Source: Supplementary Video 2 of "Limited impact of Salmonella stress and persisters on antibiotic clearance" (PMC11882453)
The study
The authors measure how antibiotics act on Salmonella enterica serovar Typhimurium in infected mice, in chemostats that mimic host tissue, and in single cells imaged live in microfluidic devices.

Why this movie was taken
It follows single cells through the steps of a standard plating (colony-count) assay. Bacteria grow slowly in nutrient-poor medium in a microfluidic chamber, are exposed to the fluoroquinolone enrofloxacin (5 mg/l according to the text) for 4 h, and are later switched to rich lysogeny broth (label "LB"). The text describes a 30 min drug-free washout before LB. All cells carry RecA(R29A)-mCherry on a plasmid under the recA promoter: compact foci mark DNA double-strand breaks, and overall brightness rises when the SOS response is induced. Single panel, red fluorescence in false colour (dark blue low, white high), probably filtered to enhance foci. Images were taken every 1 min at 37 °C; the printed clock, apparently h:min, runs from -01:00 to 10:34. The length of the scale bar is not stated.

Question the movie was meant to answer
How do RecA-mCherry signal, cell shape and growth behave before, during and after enrofloxacin exposure, and when does any change occur?

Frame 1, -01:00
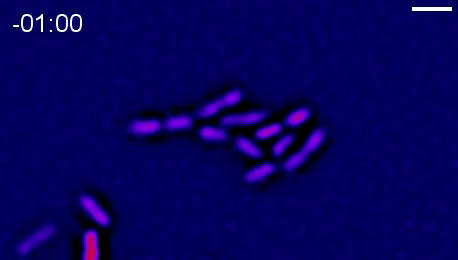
These are Salmonella cells growing slowly in nutrient-poor medium, an hour before time zero, when the drug presumably arrives. In such cells, gyrase and topoisomerase IV cut both DNA strands, pass another duplex through and reseal, relieving the twist and tangles left by replication. Enrofloxacin traps these enzymes on the cut DNA, and trapped complexes can become double-strand breaks. From work mainly in E. coli, RecBCD then trims the broken ends and loads RecA onto single-stranded DNA. The RecA filament searches for an intact copy to repair from, and also triggers LexA self-cleavage, which switches on SOS genes, including recA itself and the division inhibitor SulA. RecA-mCherry can therefore report both breaks, as foci, and SOS induction, as overall brightness, while cell length shows whether division is blocked. The experiment asks when each happens: during exposure, washout or regrowth in rich broth.

For now the population looks largely undamaged. Most cells are short rods with dim RecA-mCherry spread along the body and no clear compact foci. At least two longer cells narrow at the middle, so division is probably under way. A few cells are brighter, one markedly, which could reflect spontaneous SOS induction or simply plasmid copy-number variation.

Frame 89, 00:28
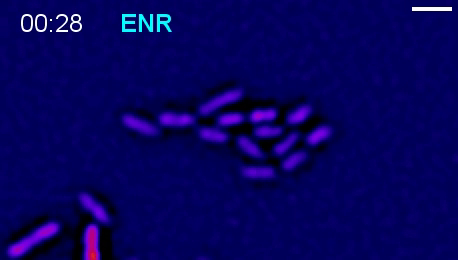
Half an hour into enrofloxacin, the population shows no common damage response. Most cells keep dim, diffuse RecA-mCherry and similar lengths, some slightly dimmer than before. One daughter cell shows uneven bright patches, too weak and brief to call break foci. The drug may already be trapping gyrase on DNA, because making and maturing new RecA-mCherry takes time, especially in slow-growing cells, so absent brightening does not rule out early damage.

Division continues: one long cell at the colony's edge split well before the drug, and another, already constricted at its arrival, separated into two daughters during exposure, probably finishing a septum begun earlier. The upper long cell has stayed undivided and its waist has faded, so its earlier narrowing was not a reliable sign of imminent division.

The outlying dim cell lengthened and brightened mostly before the drug, and its very bright neighbour briefly formed an intense spot then too, so neither change can be credited to enrofloxacin.

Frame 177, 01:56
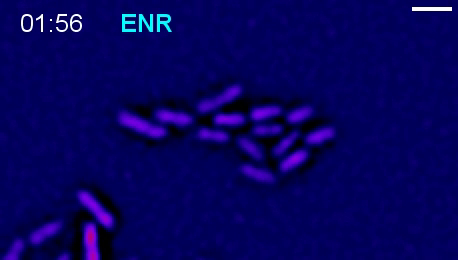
Nearly two hours into enrofloxacin, the Salmonella still show no shared RecA response. No cell has a persistent compact focus, and most stay dim. Slow reporter synthesis and maturation now explain this less easily, so breaks may be few, or trapped gyrase may be holding the DNA ends closed, away from RecBCD. The drug could also be suppressing transcription, so dim RecA-mCherry does not prove intact DNA.

Growth is uneven. Most colony cells barely lengthen and none divides, whereas the cell at the colony's outer tip and the outlying cell above the very bright one lengthen by roughly a quarter or more and brighten modestly. Early SOS with division blocked by SulA is possible, but so is ordinary slow growth with variable expression.

Division is not abolished: the long outlying cell separated early in this interval. The very bright cell dims, and the uneven patches in the colony's daughter cell even out, supporting neither lasting breaks nor sustained SOS induction there.

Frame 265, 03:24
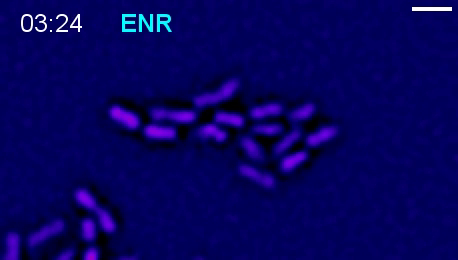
Three hours into enrofloxacin, some Salmonella still complete division, so the drug has not imposed a general SOS division block. The cell at the colony's outer tip lengthens, pinches at its middle and separates into two daughters by about 02:56. The very bright outlying cell also splits, and its elongated neighbour constricts later and is nearly divided now. The lengthening I earlier thought might reflect SulA-blocked division now looks more like ordinary growth toward division. These cells had probably replicated and largely separated their chromosomes before topoisomerase trapping could interfere, though septation does not prove the daughters' DNA is intact.

RecA-mCherry remains mostly dim. The tip cell brightens modestly and then fades, without sustained induction. The first compact focus of the exposure appears at 03:10 in a cell in the colony's middle, more than twice as bright as typical cells while the rest of that cell stays dim, and it is gone two minutes later; a weaker spot follows near 03:22. RecA probably assembled briefly on damaged DNA there. The same study's unexposed cells also make a rare brief focus, so one flash does not prove a drug-made break. Most other cells barely lengthen.

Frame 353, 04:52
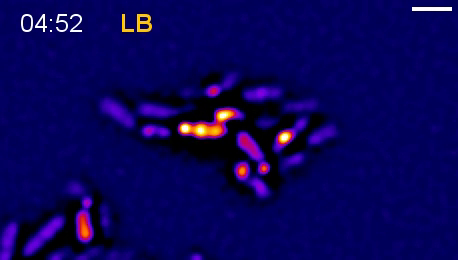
The Salmonella now mount the damage response that was missing through most of the exposure, and it starts in single cells shortly before the drug is withdrawn at 04:00. Between 03:28 and 04:02, compact RecA-mCherry spots come and go in at least three colony cells. The two-lobed cell in the colony's middle and a short outlying cell brighten from about 03:52 to 03:56, strongly by 04:08, and several others follow by 04:24, suggesting SOS induction of *recA*. Because mCherry must mature, induction probably began earlier still, so drug removal may amplify the response but is unlikely to be its only trigger. In the same study's movie of falling enrofloxacin without broth, brightening also begins under the drug.

Within minutes of LB, RecA-mCherry gathers into intense compact foci in half a dozen or more cells, some with faint bodies. Unexposed cells in the companion movie show a similar burst four minutes after LB, so the burst largely reports the nutrient shift itself, probably as restarting replication meets gaps or stalls. Remaining gyrase complexes could add breaks, but these foci alone cannot show it.

The tip cell and others lengthen modestly but stay mostly dim, although filtering beside bright neighbours may exaggerate this.

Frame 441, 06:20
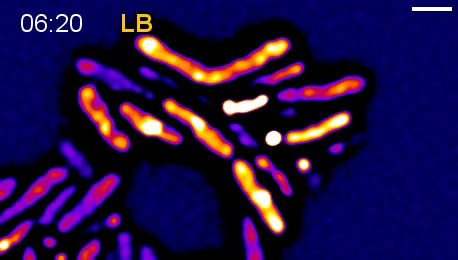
Rich broth now lets many Salmonella grow rapidly, but those with strong RecA-mCherry lengthen without clear division. The central two-lobed cell nearly doubles in length, and a curved filament, possibly two cells end to end, forms at the upper edge. Nutrients restore growth while SOS, probably through SulA, blocks septation. Unexposed cells in the companion movie lose most of their LB-induced foci within about half an hour, stay dim and keep dividing, so sustained brightening with elongation, rather than the first foci, is what marks enrofloxacin damage here.

In the curved filament, a polar focus persists and precedes the whole-body brightening that is strong by 05:52, fitting breaks followed by SOS. Other colony cells brighten later, so the dimness of many cells was partly delay, perhaps until forks met trapped gyrase or unrepaired DNA.

Growth and signal then separate. One central cell has foci at both ends, saturates throughout by 05:52 and barely lengthens afterwards, perhaps with damage too severe for growth. Other filaments keep elongating with bright patches, so repair is probably unfinished, but their fate is open. A few small cells stay dim; the neighbouring colony elongates with mostly weaker induction.

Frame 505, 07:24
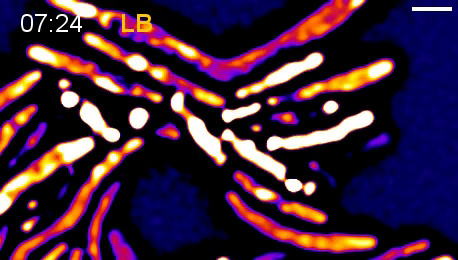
The Salmonella are now separating into cells that keep growing and cells that accumulate RecA-mCherry without growing. In the left part of the central colony, one rod goes from patchy to saturated between 06:40 and 06:52 and stops lengthening, with rounded bright patches strung along its old outline. Its neighbour with the large central focus shrinks to one intense, rounded patch with faint remnants beside it, and the central two-lobed cell saturates by about 06:28 and stops elongating. So sudden a change is hard to explain by *recA* transcription alone. RecA may be gathering on extensively broken DNA, or the cytoplasm may be collapsing; the clipped, filtered signal darkens the gaps between patches, so neither fragmentation nor death is established.

Saturation alone does not mark arrest, because two cells on the colony's right lengthen while saturating. The curved filament outgrows the field while its middle dims, perhaps by dilution.

The neighbouring colony also elongates and brightens strongly, so the weaker induction I noted there was mostly delay. Several initially dim upper cells follow, suggesting damage emerges as growth resumes. Possible divisions in the lower cells remain unresolved.

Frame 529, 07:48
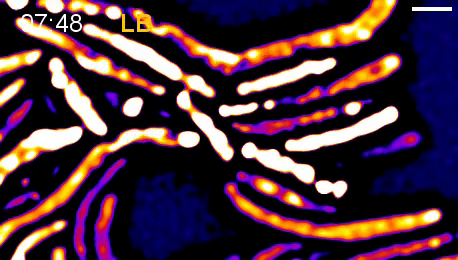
Some arrested Salmonella hold together while others keep growing. The left colony rod, patchy along its outline since 06:52, regains a continuous saturated outline by 07:28 and keeps it, though it barely lengthens. Its cell body is therefore probably intact, and its gaps were most likely patchy RecA exaggerated by filtering. Its neighbour stays a compact round body, so death remains possible there.

Intense RecA-mCherry accumulation still tends to accompany stalled growth. A patchy rod in the colony's upper part saturates by about 07:44 without lengthening, perhaps as repair fails, while saturated cells on the right elongate only slightly.

The lowest long filament, with moderate, fairly even signal, lengthens by about a third, and the left filament extends too, gaining a bright rounded end. This could be RecA at damaged DNA or a budding pole; separation is not clear. The large curved filament nearly parts at its bend around 07:36, with a bright patch on one side, but its outline joins again by 07:48, so that was not a division either. The gap in the shorter cell above the lowest filament likewise closes. SOS probably still blocks septation while LB sustains growth.

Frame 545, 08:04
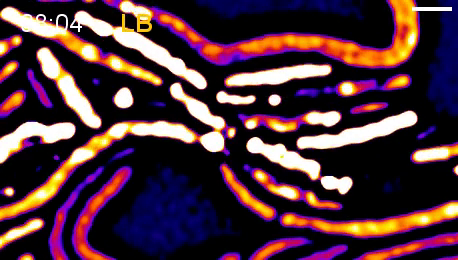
At least one damaged filament is now dividing again while still growing. The lowest long filament, whose RecA-mCherry stayed moderate and fairly even, pinches near one end by 08:00, and a clear gap opens there by 08:04, leaving a daughter less than a third of the visible length. I said SOS was still blocking septation; in this cell the block has probably lifted. In E. coli, filaments recovering from DNA damage often divide near a pole first, once repair lets LexA re-accumulate and SulA is degraded by Lon, but neither is visible here, nor is the daughter's viability.

The left filament's bright end stays unresolved, because its gap closes and reopens. Similar gaps in a dim lower filament also close, so they are not divisions.

The large curved filament keeps extending and loses its brightest patches, fitting dilution or repair. Strongly saturated rods lengthen at most slightly and the compact round body does not grow, so intense RecA accumulation still accompanies poor growth.

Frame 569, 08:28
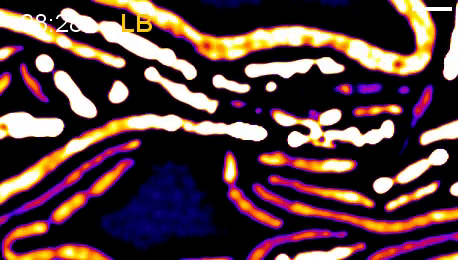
Division is returning in more of the Salmonella filaments with moderate RecA-mCherry. The U-shaped filament by the pillar narrows by 08:20 and now has two tight constrictions between bright segments, and the pole-derived daughter of the lowest long filament now appears to divide again near one end. SOS is probably easing in these cells, letting FtsZ rings form at several sites along an already elongated body, though complete separation is not yet certain.

Recovery is not shared by all. The large curved filament steadily brightens again while growing, so the dilution or repair I suggested was temporary at best; replication may be creating new breaks.

The left colony's saturated rod has carried a separate rounded end since 08:12, and another develops a bulging end, with little net growth. This could be polar division or cytoplasm retracting in a dying cell. The compact round body stays unchanged.

The left filament's bright end lengthens, but its gap closes again. Cells on the colony's right abruptly rearrange around 08:24, so their new contacts and apparent fragments do not establish division.

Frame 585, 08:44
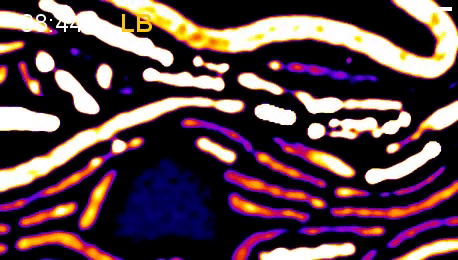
Recovery now reaches completed division in the moderately bright Salmonella. The U-shaped filament by the pillar separates into several rods between 08:32 and 08:44, and the lowest long filament's pole-derived daughter splits too. That filament also divides again by 08:36, and the pieces stay apart. SOS-blocked septation has therefore been relieved in this lineage, but one short daughter brightens towards saturation, so its DNA may still be damaged.

The left filament finally sheds its bright end, a saturated rod that does not lengthen while the filament itself brightens. The large curved filament grows undivided and nears saturation, indicating strong, continuing SOS.

A saturated rod beneath it loses nearly all RecA-mCherry between 08:36 and 08:40, leaving a round spot and faint body in its place. Its envelope has probably ruptured and leaked protein, although displacement exposing another cell is possible. A dim neighbour brightens at about that time, perhaps partly because filtering no longer suppresses it.

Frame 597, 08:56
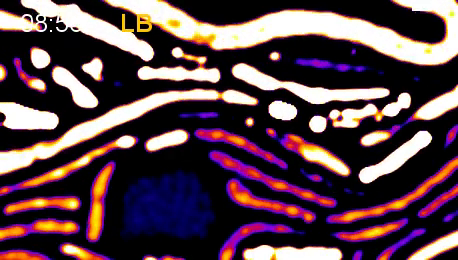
Repaired or mildly damaged Salmonella are now outgrowing the heavily induced ones. Beside the pillar, a rod with moderate RecA-mCherry lengthens by about a quarter in 12 minutes and narrows at its middle, and a neighbouring filament divides by about 08:50. Growth and septation are therefore working together again, fitting falling SOS inhibition, though persistent RecA signal means that repair need not be complete.

Strongly saturated cells diverge further. One rod keeps its length while it is carried along, probably pushed by growing neighbours. Another shortens into a rounded body, as if its wall is failing, although tilting out of the focal plane could look similar. The large curved filament loses most of its dimmer patches without dividing, so SOS probably remains strong there.

At the right, a bright end segment enlarges, but its thin link to the parent filament opens and closes, leaving division unproven. Nearby, a short moderate cell fades to faint fragments; lysis or displacement from focus could explain this.

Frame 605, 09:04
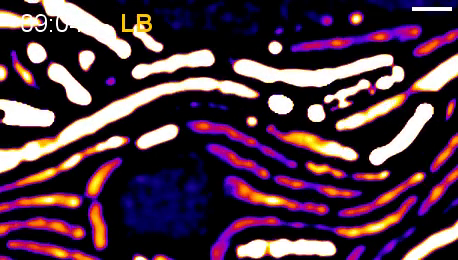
The most strongly induced filament now fails abruptly. The large curved Salmonella filament still held saturating RecA-mCherry at 08:58, but by 09:00 it dims along its whole length while keeping its outline, and by 09:02 only a faint haze remains. Loss in place points to lysis: its envelope has probably ruptured and leaked protein, rather than SOS easing, since dilution by growth could not clear so much RecA in four minutes. Both arms on either side of its bend fade together, which suggests one continuous cytoplasm. Prolonged elongation with unrepaired DNA may have weakened the wall, or damage may have induced a prophage; neither is visible. The filament beneath it brightens, probably partly because filtering no longer suppresses it.

Moderately bright cells keep dividing. The rod beside the pillar separates into two daughters, and a filament on the pillar's other side splits too. The bright end segment at the right lengthens markedly but stays linked to its parent.

The short cell I thought might have lysed probably reappears as two short rods, so its fading was likely focus or filtering.

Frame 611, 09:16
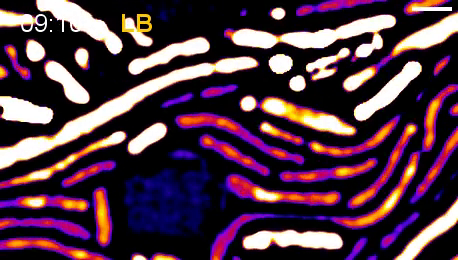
Narrow waists now appear in some strongly induced Salmonella, but they do not yet amount to division. On the movie's own clock, which reads 09:10, the saturated filament near the colony's upper edge, unbroken at 09:08, pinches sharply near one end and narrows at a second site. The long saturated filament above the pillar also keeps a tight waist beside its end segment. If these were septa, SOS block would be easing despite abundant RecA, since SulA is degraded quickly while RecA-mCherry probably persists. A pinch that forms within two minutes as crowded neighbours push past could equally be bending, uneven cytoplasm or clipped signal. Neither cell has separated.

The bright end segment at the right loses about half its visible length and stays on a thin link, so the marked lengthening I reported was probably tilt or overlap rather than growth.

Moderately bright cells beside the pillar keep lengthening modestly, and one recent daughter dims, perhaps by dilution or by filtering beside its bright neighbour. The broad cell right of the pillar instead brightens at both ends without lengthening, suggesting unresolved damage. The compact round bodies still do not grow.

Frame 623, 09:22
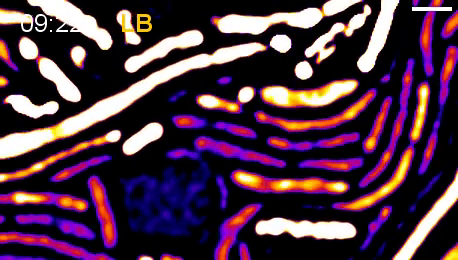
Septation now runs through the moderately induced Salmonella as a series. Right of the pillar, one long filament splits near its middle, its left half then appears to split again, and its right half narrows. The filament beneath sheds an end cell, and the curved filament farther right divides by about 09:20. Other cells there still lengthen, so FtsZ rings are probably converting stored filament length into rods as SulA falls. Their RecA-mCherry persists or dims only gradually, as expected for a stable protein diluted by growth.

The saturated cells do not share this. The upper filament's sharp pinch relaxes to a broad waist within two minutes, and the tight waist above the pillar closes by about 09:14, so both were passing changes of shape or signal rather than septa. At the left, a broad saturated rod abruptly becomes thin and bent at 09:20, perhaps by envelope collapse or tilt.

The bright end segment and its parent vanish within about two minutes, between 09:10 and 09:12; lysis or displacement could explain this, because neighbouring cells move into the space at once.

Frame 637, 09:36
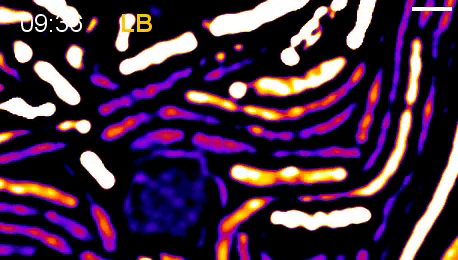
Another strongly SOS-induced Salmonella filament fails abruptly, and cells that still grow take its place. The long saturated filament above the pillar is intact at 09:22 and gone by 09:24, together with the round body at its tip, while most neighbours hold position. This fits lysis better than displacement and resembles the curved filament's earlier collapse. Dimmer rods appear at once in that space, partly because filtering no longer suppresses them, and over the next 12 minutes their group spreads further into the gap. A short saturated rod swings round and is carried along without lengthening, probably pushed by growing neighbours.

Division continues among moderate cells: a long filament on the right separates through a thinning link. However, both halves of the curved filament I credited with falling SOS lengthen while brightening towards saturation, so I inferred recovery there too soon. Septation had probably outpaced repair, or new breaks are forming. The broad cell right of the pillar still does not grow.

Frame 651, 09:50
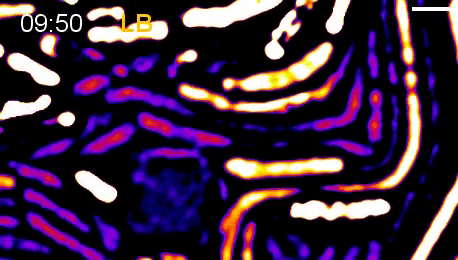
Growth continues in some Salmonella even as RecA-mCherry accumulates, so induction and growth arrest are not strictly coupled. The brightening curved filament on the right keeps its division site and, by 09:50, its lower half has a second constriction that sets off a short bright segment at its upper end. Division near a pole can free a small cell from a damaged filament, but this segment is not clearly separated. A bent filament right of the pillar extends its tip, and the paired filament above brightens almost to saturation, perhaps because replication keeps making breaks.

The most saturated cells still behave passively. The short rod beside the pillar turns about half a revolution without clear lengthening. The wavy rod at lower right shifts outward at constant length, while upper saturated rods move left, probably pushed by growing neighbours. The broad cell loses its central bright patch without lengthening, so its RecA may be redistributing, but repair is unproven. Brief breaks in dim cells around 09:48 are probably defocus.

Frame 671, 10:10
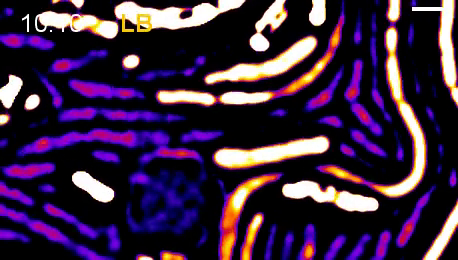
Two outcomes now separate more clearly: some Salmonella still couple growth to constriction, while others only accumulate RecA-mCherry. The lower half of the curved filament on the right lengthens by nearly half in 20 minutes and gains a new waist, so it keeps growing and placing division sites while SOS remains strong. The short segment near its upper end is still linked, and its lower constriction is becoming shallower rather than closing off. Right of the pillar, dim cells multiply into short rods, probably as septation resumes, though shifting focus may contribute.

In the lower paired filament, a saturated cell narrows to a thin link at 10:10, without clear separation, beside a moderate cell that separated from view at about 09:52 and now touches it again. The upper filament saturates without clear lengthening, and its end bud smooths out.

The broad cell right of the pillar also saturates at constant length, so the central loss I reported was not repair. The wavy rod's waist deepens without growth, suggesting cytoplasmic collapse more than division. A saturated rod and round cell at the left vanish by 09:56; lysis or displacement could explain this.

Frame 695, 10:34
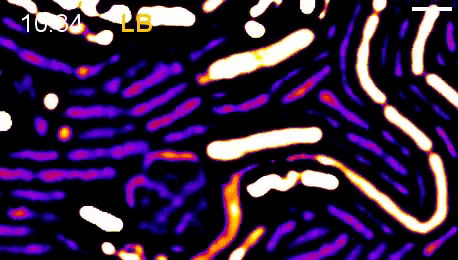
Strong RecA-mCherry now coexists with rapid growth and repeated constriction in the curved Salmonella filament on the right. Below its recent waist it lengthens by about half in 24 minutes, that waist tightens to a thin link, and a new constriction, clear by 10:30, sets off another rod. Not every constriction leads to division: the one beneath the short upper segment refills by 10:14, and the segment rejoins its neighbour. Septation has probably escaped SulA at some sites despite saturated, stable RecA, though the rods stay close to one another and repair is unproven.

Among the dim cells, growth packs more rods into the space left of this filament. One shrinks to an intense round spot and looks rod-like again by 10:26, more likely tipping end-on than forming a break focus. Others left of the pillar briefly show a compact spot within a dim body, as unexposed cells growing in LB occasionally do, so such spots need not mean remaining drug damage.

The lower paired filament saturates, its thin link refills, and it slides lengthwise out of view, displaced rather than lysed. The broad cell, wavy rod and short rod still do not lengthen. At the movie's end, growth and division, not RecA brightness alone, best distinguish recovering cells, but colony-forming ability remains untested here.

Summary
Enrofloxacin traps gyrase and topoisomerase IV on cut DNA. From other work, RecA loads at processed breaks and triggers SOS, which raises RecA and blocks division through SulA. Before the drug and through most of the 4 h exposure, these slow-growing Salmonella stayed short and mostly dim. A few still divided, as late as about 03:36. Brief RecA-mCherry foci appeared in a few colony cells from 03:10, two cells began a sustained rise at about 03:52–03:56, just before drug removal at 04:00, and several followed by 04:24. Intense foci came within minutes of LB, but unexposed cells in a companion movie make a similar burst. Between about 05:00 and 07:30, many cells elongated without clear division while foci and whole-body signal increased, some much later than others; unexposed cells stayed dim and kept dividing. Fates then diverged. Several saturated cells barely grew, and two filaments abruptly lost their signal (08:58–09:02, 09:22–09:24), probably by lysis. Moderately bright filaments resumed division from about 08:04, and dim short rods filled much of the field by 10:34. Repair and falling SulA probably explain this recovery, but neither was seen directly.

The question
The movie answers this partly: timing is clear, mechanism and final survival less so. Before the drug (-01:00), cells are short, dim and slowly growing. During exposure (00:28–03:24), they show no shared RecA response, persistent foci or filamentation, and division is not abolished. A sustained rise begins at the end of exposure (03:52–04:00), spreads during washout, and becomes dramatic in LB: foci by 04:52, elongation by 06:20, extreme filaments by 08:28, then signal loss or renewed division (09:22, 10:34). Most visible damage response thus follows exposure. This fits E. coli after ofloxacin, where persisters induce SOS and filament during recovery before septating at several sites [PMC6414640]. The companion movie of unexposed cells shows that early LB foci are not specific to the drug, whereas sustained brightening and filamentation are absent there. Slow reporter maturation could hide earlier damage, filtering and saturation obscure foci, and cells leave the field. Colony formation is not tested.

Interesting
First, RecA-mCherry starts to rise in single cells shortly before drug removal. Release of trapped gyrase or recovering transcription may amplify it, but is unlikely to start it alone. In the companion movie of falling enrofloxacin without LB, cells also brighten while drug is present, so broth is not required. Washout at different times, with a faster-maturing SOS reporter, could separate drug level from elapsed time.

Second, whole filaments lose saturating signal within two to four minutes, after hours of SOS, while the rest of the field holds its brightness. Lysis is likely; wall failure or prophage induction are guesses. Phase contrast with propidium iodide would test lysis, and a prophage-cured strain would test the phage explanation.

Third, the curved filament on the right lengthens and constricts repeatedly while saturated (09:50–10:34). One waist tightens to a thin link, but another constriction refills, so narrowing alone does not prove division. SulA may fall faster than stable RecA, or septation may outpace repair. Imaging FtsZ, SulA and nucleoids together, then tracking each daughter, would show whether these divisions yield viable cells.

